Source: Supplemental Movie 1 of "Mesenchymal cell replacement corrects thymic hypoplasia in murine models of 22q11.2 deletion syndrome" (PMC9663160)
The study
The authors compare embryos with normal and reduced levels of the transcription factor Tbx1, to learn which cell types account for the thymus phenotype of the syndrome. The syndrome can also affect the heart and parathyroids.

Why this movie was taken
It accompanies the still images of the opened cardiothoracic region of embryos from Tbx1+/neo2 intercrosses. It shows one Tbx1neo2/neo2 embryo (about 35% of normal Tbx1), with the thymic lobes removed so that the aorta and its blood flow can be seen. The stage is probably E18-E18.5, as in the figure cited with it, but is not stated for the movie. It is a single colour view of dissected tissue; no fluorescent marker is described, and the colours appear to be those of tissue and blood. No control embryo, labels, clock or scale bar appear in the frames supplied; frame interval and magnification are not given.

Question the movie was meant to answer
How are the aorta and the vessels near the heart arranged in this embryo, and how does blood move through them?

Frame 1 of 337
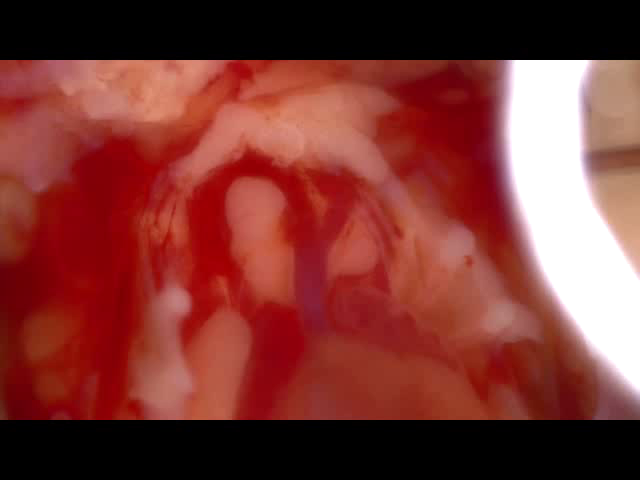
This is the opened chest of a late-gestation mouse embryo, seen apparently from the front, with the ventricles at the bottom and the outflow vessels running toward the neck. The ventricular mass fills the base of the view, a dark, blood-filled chamber beside it is probably the right atrium, and the rounder, thin-walled one opposite is probably the left atrial appendage. Between them a blood-filled trunk leaves the heart and forks into a Y, which I read tentatively as the aorta and its branches. The paler bodies flanking it are uncertain, since the thymic lobes are said to have been removed.

Normally the ascending aorta curves into a left-sided arch, while a separate pulmonary trunk joins it through the ductus arteriosus, which lets fetal blood bypass the lungs. From other work, Tbx1 in pharyngeal tissues supports fourth arch artery formation and supplies second heart field cells to the outflow tract; its loss can interrupt the arch, misplace a subclavian artery or leave the outflow undivided. This embryo, at about 35% of normal Tbx1, tests which arrangement results.

The vessels are now full of blood, but one frame cannot show flow or heartbeat. No continuous arch or separate pulmonary trunk is clear, though either may lie hidden.

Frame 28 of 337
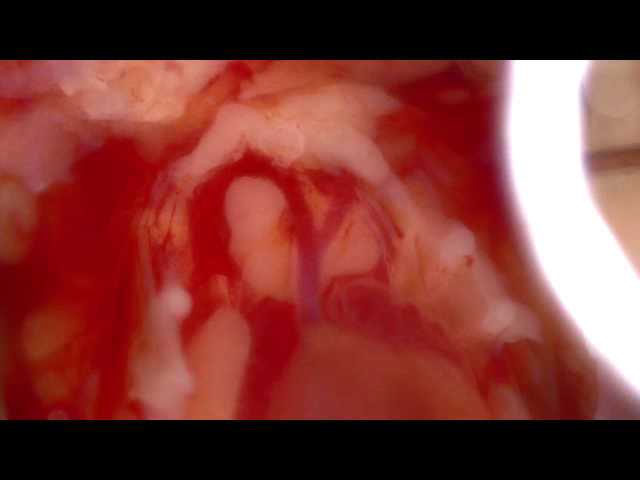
The trunk leaving the heart has narrowed, probably as its stretched wall recoiled after a ventricular ejection and drove stored blood onward. It stays full to about frame 6, so ejection was still holding it open as the movie began. It then thins fastest over roughly the next ten frames, more slowly afterwards, and by frame 28 has lost about a third of its width, while its two limbs also thin but stay blood-filled. The upper border of the ventricle rises around the trunk's base mainly during the fast phase, which fits ventricular relaxation and early filling. The presumed left atrial appendage darkens, probably as venous blood fills it.

A trunk that empties just as the ventricle relaxes behaves like an artery in continuity with the heart, which supports reading it as an outflow vessel. It does not show whether this is the aorta or an undivided trunk. No blood cells can be followed, so flow direction is inferred, and no second expansion has yet shown that this is a repeating heartbeat.

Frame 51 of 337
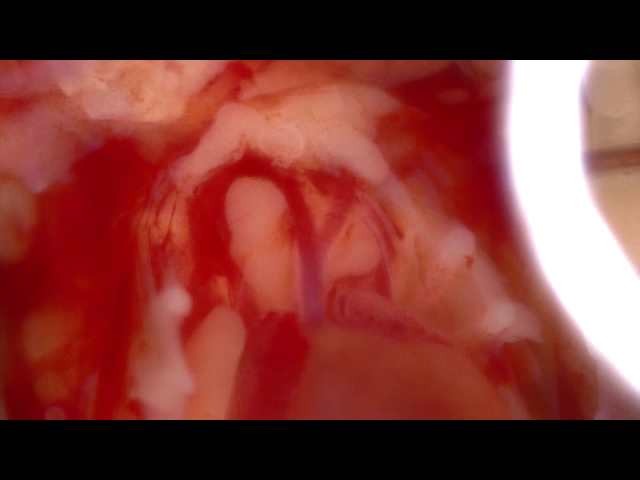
The atria are contracting, after a long pause in which the ventricles and trunk stayed relaxed. From frame 28 to 46 the trunk hardly changes, while the presumed left atrial appendage slowly darkens and its upper border creeps up, as expected if veins keep filling it. By frame 51 that appendage has shrunk to a paler, flattened, folded flap, as expected when its thin muscular wall squeezes out blood. The upper border of the presumed right atrium begins to drop at about frame 47, slightly before the left, so one impulse probably spread from right to left, as it would from the sinoatrial node. Some of the right chamber's change may be displacement, since it also spreads toward the ventricle. This active shortening strengthens the identification of both as atria.

The atrial blood probably tops up the ventricles. The outflow trunk stays narrow, so ejection has not begun. The long rest suggests a slow beat, perhaps because the dissected embryo is cool or short of oxygen, but without a frame interval I cannot give a rate. The retracted appendage still reveals no clear separate pulmonary trunk or continuous arch.

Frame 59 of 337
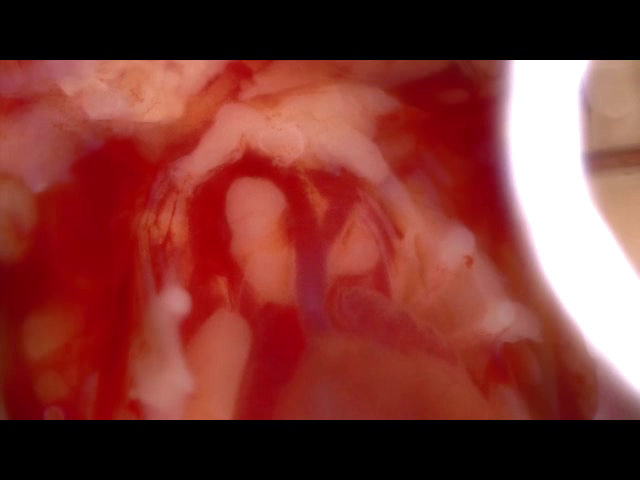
The ventricles have now begun to contract and eject blood into the outflow trunk. After the atrial squeeze the trunk stays narrow until about frame 56, then by frames 58 to 59 it widens along with both its limbs, while the ventricle's upper border draws down from its base. The pause between atrial and ventricular contraction fits slow conduction through the atrioventricular node, which gives the ventricles time to receive atrial blood. The left atrial appendage is already plumper and darker, so it is probably relaxing and refilling as the ventricle pulls its base downward.

This second expansion supports a repeating heartbeat and an arterial trunk, since the trunk fills as the ventricle shortens. Both limbs swell almost together, so they probably share this supply. In other work, a straight ascending aorta splitting into two carotids is typical of an interrupted arch; that is possible here, but a hidden arch or pulmonary trunk is not excluded.

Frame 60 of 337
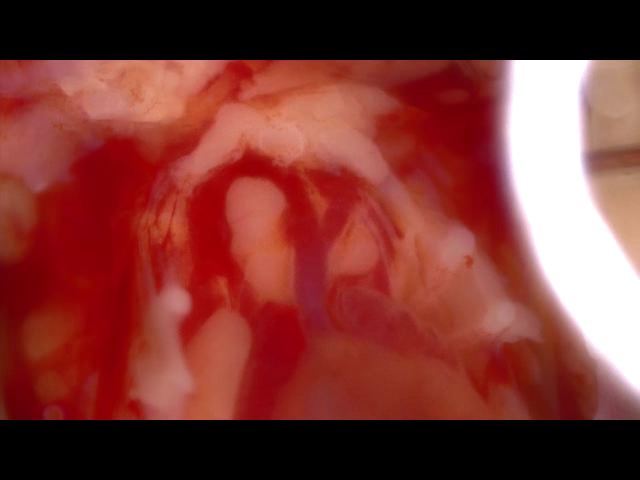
Ventricular ejection is probably continuing, since the outflow trunk widens a little more along its straight segment, by perhaps a tenth. Its wall is presumably still stretching because blood is entering faster than it leaves through the two limbs, storing part of the stroke for later recoil. The limbs themselves barely change.

The presumed left atrial appendage also looks slightly fuller along its outer part, where the ventricle's border sits a little lower. This fits atrial refilling as the contracting ventricle draws its base down, but both shifts are close to the limit of this soft image. The presumed right atrium remains dark with blood and shows no clear change.

This single step adds continuity to the expansion already described rather than a new phase. It does not show flow direction within the trunk, and still reveals neither a continuous arch nor a separate pulmonary trunk.

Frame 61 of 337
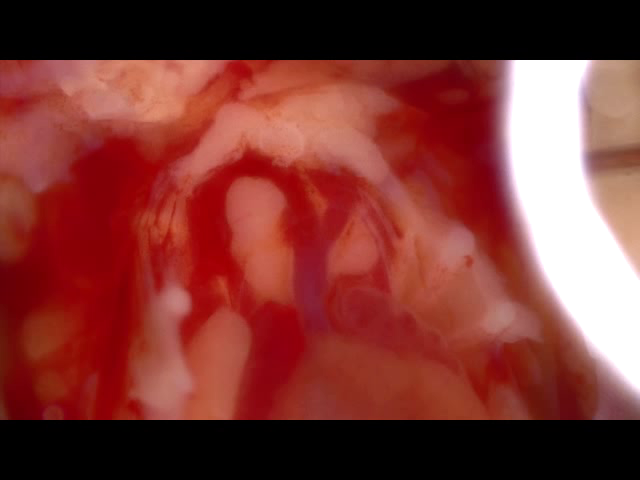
Ventricular ejection probably continues, but the outflow trunk seems to have nearly stopped widening. Its straight segment and both limbs keep almost the same width as in frame 60, as expected when blood leaves through the branches about as fast as the ventricle supplies it, or when the wall is close to its limit of stretch. One step cannot show whether this is peak distension.

The clearest change is in the presumed left atrial appendage: its upper border drops slightly and a notch separates its rounded body from a smaller outer lobe, while the adjoining ventricular border also sits a little lower. Probably the shortening ventricle is drawing the atrial base down and reshaping this thin, compliant pouch. It stays dark with blood, so there is no sign of a second atrial squeeze, but whether its volume changed is unclear, partly because the image sharpness also shifts. The presumed right atrium stays full, and the arch arrangement remains unresolved.

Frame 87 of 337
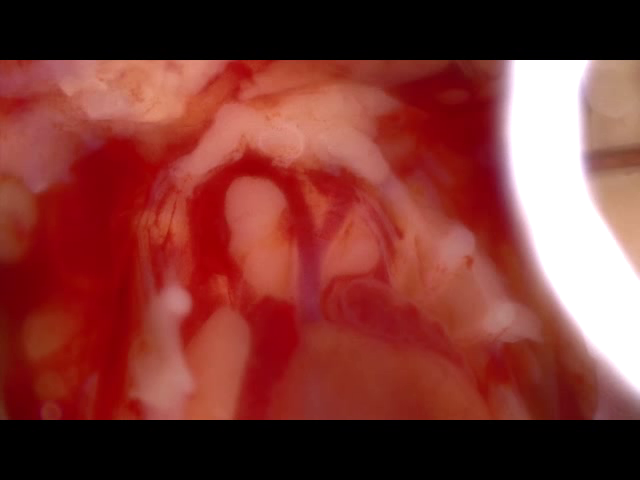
The ventricles have relaxed, and the outflow trunk is recoiling, probably pushing its stored blood on through its branches. The trunk holds its full width until about frame 67, so frame 61 was close to peak distension. It then loses nearly a third of its width by about frame 76, over the same frames in which the ventricular border rises around its base, and thins only slowly after that, to a little under two thirds of its peak by frame 87. The slow tail fits elastic emptying behind a closed outflow valve. The fast part coincides with ventricular relaxation, so a brief leak back before the valve closes cannot be excluded.

The presumed left atrial appendage rides up with the heart's base and looks plumper, probably from venous return; no atrial squeeze is visible.

Both limbs narrow and become paler with the trunk. The limb toward the embryo's left pales more obviously, while the opposite limb starts darker and stays darker, perhaps because it lies over dark blood or at a different depth. This second recoil supports a repeating beat, but the exposed tissue still shows no clear arch crossing to the left.

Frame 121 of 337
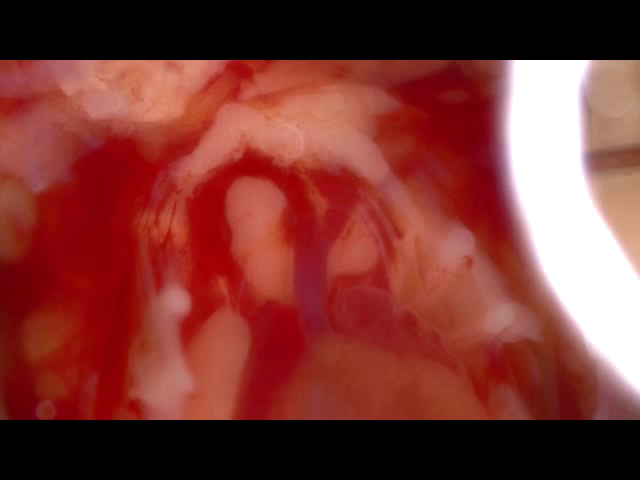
The heart has completed another full cycle and is ejecting again, so the beat repeats in the same order: rest, atrial squeeze, ventricular ejection. Through frame 104 the trunk hardly changes. The upper border of the presumed right atrium starts to drop at about frame 106, a frame before the left atrial appendage, and by frame 110 the appendage has collapsed to a pale, folded flap while the trunk stays narrow through about frame 114. By frame 121 the ventricle's border has drawn down, the trunk has widened by more than half, and the appendage is plump again.

The two atrial squeezes are about 59 frames apart, and each is followed by one ejection, which suggests one-to-one atrioventricular conduction despite the dissection. The right atrium again leads slightly, as expected of an impulse from the sinoatrial node.

Both limbs darken and thicken together with the trunk, by a similar fraction, so the left limb's earlier pallor was probably emptying between beats, and the two behave like branches of one arterial supply. Even with the trunk distended, no arch crossing left or separate pulmonary trunk appears, which is compatible with an interrupted arch but does not prove it.

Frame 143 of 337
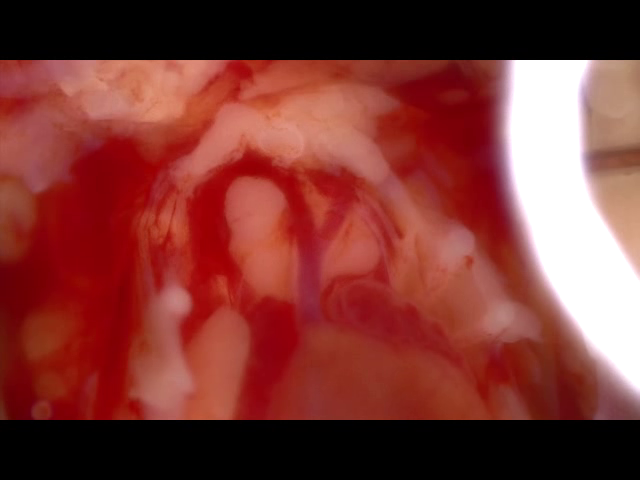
The ventricles have relaxed again, and the outflow trunk is recoiling and driving its stored blood onward. The trunk stays near full width through frame 125, then loses about a quarter by frame 132, as the ventricular border rises around its base. From there to frame 143 it narrows only slightly. This fast-then-slow decline is what an elastic artery does when pressure falls as blood runs off, although a brief leak back before the outflow valve closes could add to the fast part.

Both limbs thin and pale with the trunk, the left more visibly because the opposite limb is darker throughout. This repeats the pattern of the previous beat and supports a shared supply. The presumed left atrial appendage rides up with the heart's base and stays plump, probably filling from the veins, with no new squeeze.

A dark curved rim beside the appendage becomes clearer, but it does not visibly pulse with the trunk. It may be pooled blood or a deeper vessel, so a hidden pulmonary trunk remains possible. No leftward arch appears.

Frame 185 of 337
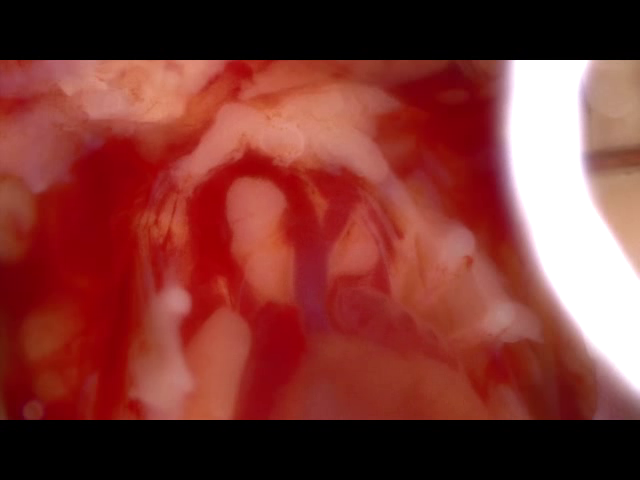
The heart has completed a third observed atrial squeeze and is ejecting again, after a rest in which the trunk changed little through frame 171 and the left atrial appendage slowly filled. By frame 178 that appendage has flattened into a pale, folded flap and the presumed right atrium's upper border has dropped, with the trunk still narrow. The trunk begins to widen at about frame 182, and by frame 185 it is more than half as wide again, both limbs are dark and thick, and the ventricular border has drawn down. The appendage is plumper again but still pale, so it is probably only partly refilled.

One-to-one atrioventricular conduction therefore persists. This squeeze began about 67 frames after the last, against 59 before, so the pacemaker may be slowing slightly, perhaps from cooling or low oxygen, though one longer interval is weak evidence.

The dark rim stays beside the collapsed appendage and does not clearly widen during ejection, which favours pooled blood or a non-pulsing vessel over a pulmonary trunk, without excluding one. The distended trunk still ends in two headward limbs, with no visible leftward arch.

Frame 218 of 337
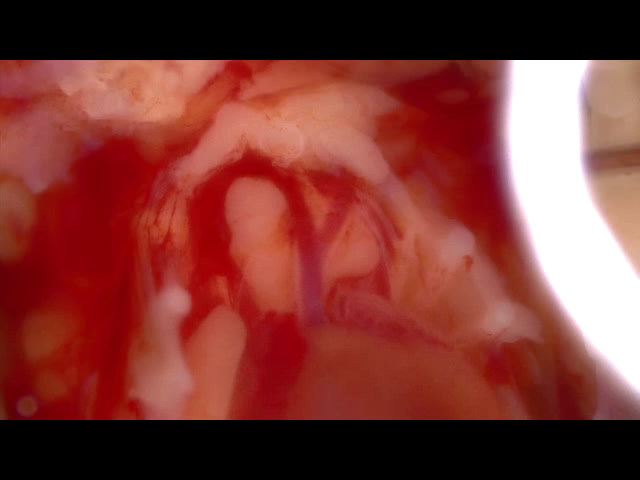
The atria are squeezing again, and this time early, after the ventricles have ejected and relaxed. The outflow trunk stays distended to about frame 191, then loses roughly a fifth of its width by frame 196 as the ventricular border rises, and tapers slowly to about two thirds of its peak by frame 213, so the elastic run-off of earlier beats repeats. The left atrial appendage darkens and rounds during this time, probably refilling from the veins. By frame 218 it is flat and folded and the presumed right atrium's upper border has dropped, while the trunk remains narrow, so ejection has not visibly begun.

This squeeze follows the last by only about 36 to 46 frames, against roughly 55 to 73 before, so my suggestion of a slowing pacemaker is not supported. The rhythm looks irregular, perhaps from a premature atrial impulse or unstable pacemaker in a stressed heart, though uneven video timing could mimic this.

The retracted appendage exposes no clear pulmonary trunk or leftward arch.

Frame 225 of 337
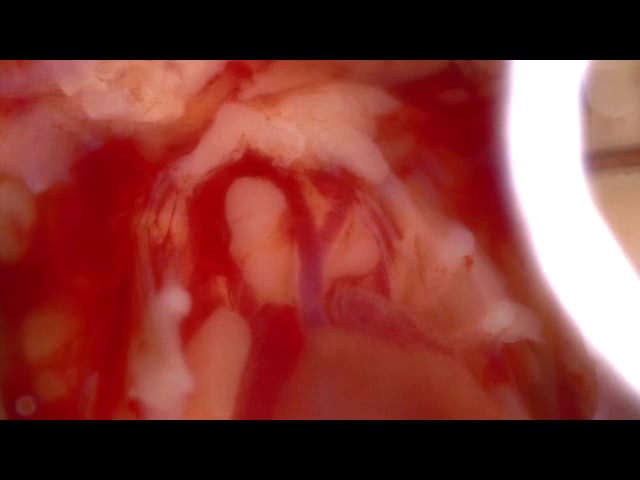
The atria are relaxing and refilling after their early squeeze, the right before the left, while the ventricles have yet to show a clear ejection. The presumed right atrium's upper border starts to rise at about frame 220 and has recovered most of its drop by frame 225. The left atrial appendage stays flat and folded through about frame 223, and only then thickens, its folds smoothing as blood returns, probably from the pulmonary veins. The right atrium also began its squeeze slightly earlier, so an impulse starting near the sinoatrial node and crossing to the left could explain part of this order. The longer gap in recovery may also reflect different venous return or wall stiffness.

The ventricular border and the outflow trunk with its two limbs remain near their resting positions and widths, with any change too small to trust. The impulse is therefore probably still in, or just leaving, the atrioventricular delay. Whether this early atrial beat conducts to the ventricles is not yet shown, and a blocked beat remains possible.

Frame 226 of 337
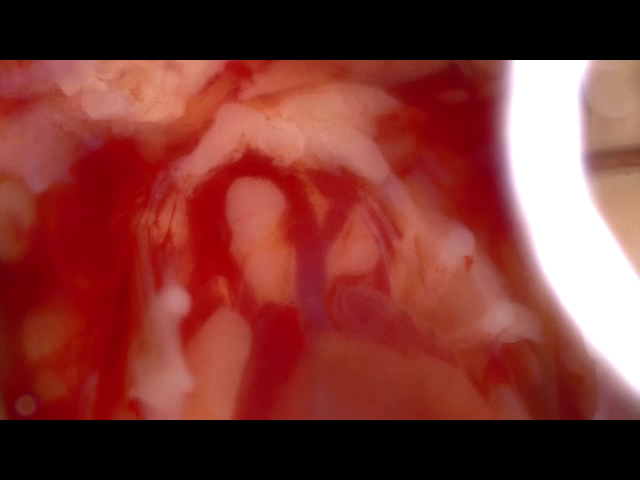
The ventricles have started to eject, so the early atrial impulse did conduct, and the blocked beat I left open is ruled out. In this one step the outflow trunk widens by more than a third. The limb toward the embryo's left thickens and darkens, and the opposite limb darkens and broadens with it. The ventricular border draws down from the trunk's base in the same step.

The abrupt expansion, against the slow narrowing of earlier beats, fits blood entering a compliant artery faster than its branches drain it. One-to-one conduction therefore survives the shortened interval, with an atrioventricular delay of about ten frames, broadly like that of earlier beats.

The left atrial appendage looks darker and fuller, probably refilling as the base descends, while the presumed right atrium barely changes. Both limbs again fill from the same trunk, but no leftward arch or separate pulsing pulmonary trunk appears.

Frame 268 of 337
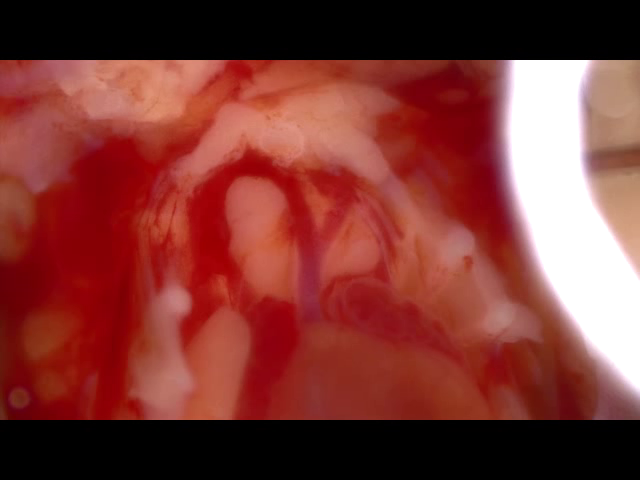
The ventricles have finished ejecting and relaxed, and the heart is resting while the outflow trunk drives its stored blood onward. The trunk reaches its peak by about frame 228, holds near it to about frame 233, then loses roughly a quarter of its width by frame 240 as the ventricular border rises around its base. It tapers more slowly to about two thirds of its peak and barely changes after frame 254, so the early beat is followed by the same elastic run-off as the others. Its peak width and the time it stays distended also match the earlier beats, so the shortened rest has not visibly weakened this ejection. Both limbs again thin and pale, the left more conspicuously.

The left atrial appendage darkens and becomes more lobed, probably filling from the veins. No new squeeze is evident by frame 268, at least 50 frames after the early one, so the short interval has not been repeated, which favours an isolated early impulse over a lasting speed-up.

The dark rim beside the appendage becomes clearer as the trunk empties, which weakens the case for a pulsing pulmonary trunk, although the heart's movement may simply expose it. No leftward arch appears.

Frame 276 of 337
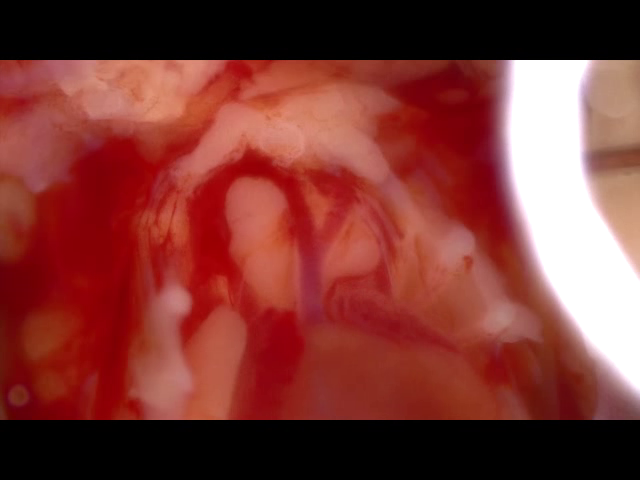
The atria are squeezing again, ending the rest that followed the early beat, and the ventricles have not visibly answered yet. The presumed right atrium moves first: its upper border drops at frame 274, when the left atrial appendage is still almost full. By frame 275 the appendage has lost much of its height and paled, without yet being completely flat. The order repeats that of earlier beats and fits an impulse that starts near the sinoatrial node and spreads quickly to the left. The outflow trunk stays narrow to frame 276, so the impulse is probably in the atrioventricular delay.

This squeeze comes about 58 frames after the early one, close to the first interval of about 59. The early impulse was therefore followed by a near-normal interval without a long compensating pause, which would fit an atrial beat that reset the pacemaker, if video timing is even.

The shrunken appendage opens a blood-dark space above it, but no pulmonary trunk or leftward arch can be recognised there.

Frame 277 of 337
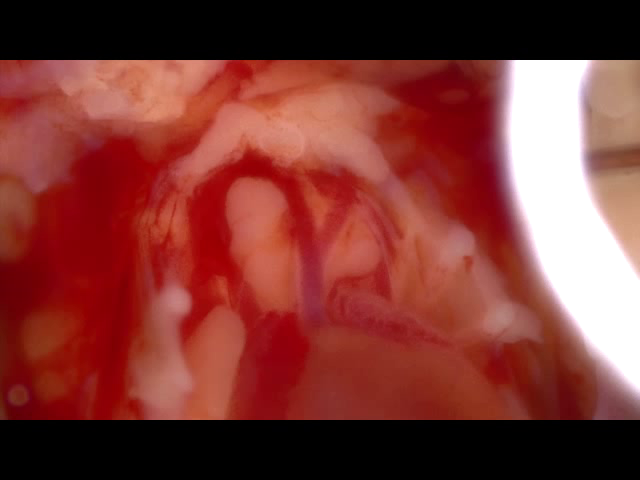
The atria are probably completing their squeeze, pushing a last part of their blood into ventricles that are still relaxed. In this single step the left atrial appendage becomes paler across its body, and the remaining dark blood is confined to patches along its lower margin, next to the ventricle. This fits thin muscular walls folding together as blood leaves, although the image also sharpens here, which would make the folds and patches easier to see.

The presumed right atrium's upper border sits slightly lower, and its dark part spreads a little further over the ventricle's edge. Its blood may be shifting toward the ventricle, but displacement of the whole chamber would look similar.

The outflow trunk and both limbs keep their resting width, and the ventricular border beside the trunk has not clearly drawn down. Ejection has therefore not visibly begun, consistent with the impulse still being in the atrioventricular delay. The vessel arrangement is no clearer.

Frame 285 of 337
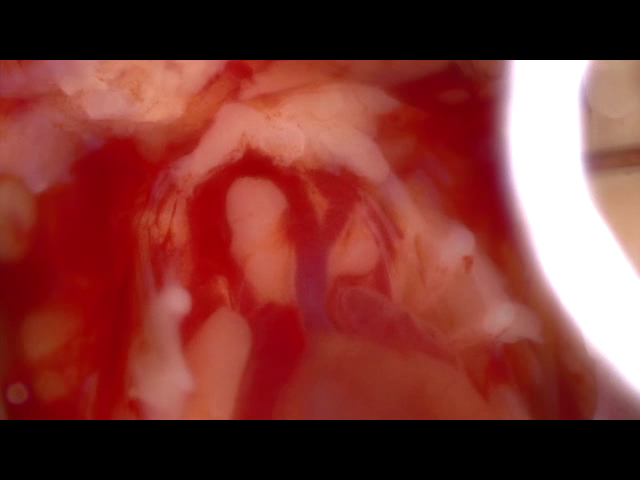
The ventricles are ejecting again, so the atrial impulse that ended the rest has also conducted and the one-to-one sequence holds. The outflow trunk keeps its resting width to about frame 281, starts to widen at 282, and is about half as wide again by frame 285. Both limbs thicken and darken with it, while the ventricular border draws down. Ejection follows the start of the atrial squeeze by about eight frames, against roughly nine to eleven after the early impulse, so atrioventricular conduction changes little even though the atrial intervals varied widely.

The presumed right atrium's upper border rises back from about frame 278, four frames before the trunk expands. The left atrial appendage stays flat until about frame 281, then smooths and thickens. Right atrial refilling therefore probably starts with the muscle's own relaxation, whereas the left recovers only around the start of ejection, when the descending ventricular base may also help.

The distended trunk again supplies only two visible headward limbs. No leftward arch or separate pulsing pulmonary trunk appears, which still leaves a hidden vessel possible.

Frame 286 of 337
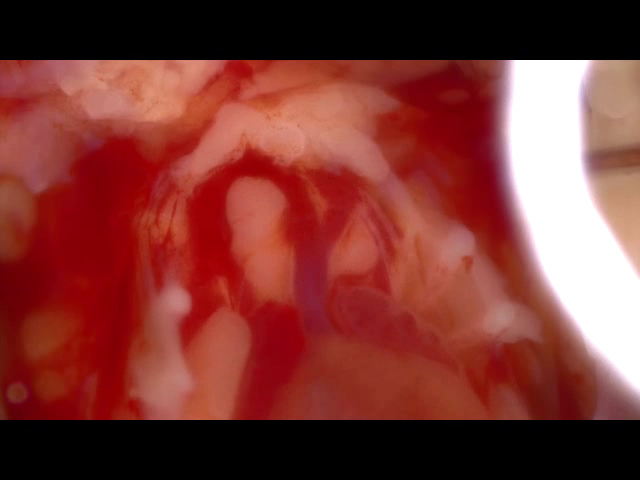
Ventricular ejection is probably continuing, with blood still entering the outflow trunk faster than its branches drain it. The trunk widens a little more along its straight segment, by less than a tenth, and the base of the limb toward the embryo's left looks slightly broader. Most of this beat's expansion was therefore already complete by frame 285, and the wall may be nearing its distension limit, as in the first ejection, where a fast rise was followed by a near-plateau.

The left atrial appendage appears fuller and darker along its outer part, where a small lobe is now set off by a notch. This fits continued refilling of a relaxed, thin-walled pouch, probably helped by the descending ventricular base, although the ventricular border itself moves too little to measure securely. The presumed right atrium stays full and essentially unchanged.

The vessel arrangement is no clearer than before, with the same two headward limbs.

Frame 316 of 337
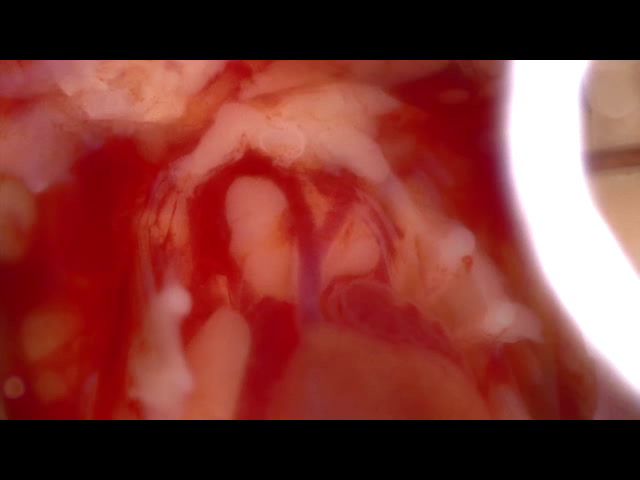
The ventricles have relaxed and the outflow trunk has recoiled, so the heart is again resting between beats while stored blood runs off through the branches. The trunk holds its peak width to about frame 291, loses roughly a fifth by frame 296 as the ventricular border rises around its base, then tapers to about two thirds by frame 306 and barely changes afterwards. This matches the earlier beats, so the uneven atrial timing has not visibly altered the arterial run-off.

The left atrial appendage rides up with the heart's base and becomes darker and more lobed, probably filling from the veins. No new squeeze appears by frame 316, about 41 frames after the last, which is still within the usual interval.

The left limb thins with the trunk, whereas the narrow paired strands lateral to it keep their width. They are therefore more likely veins or nerves than large arteries, though depth could hide small pulsation. No leftward arch is exposed.

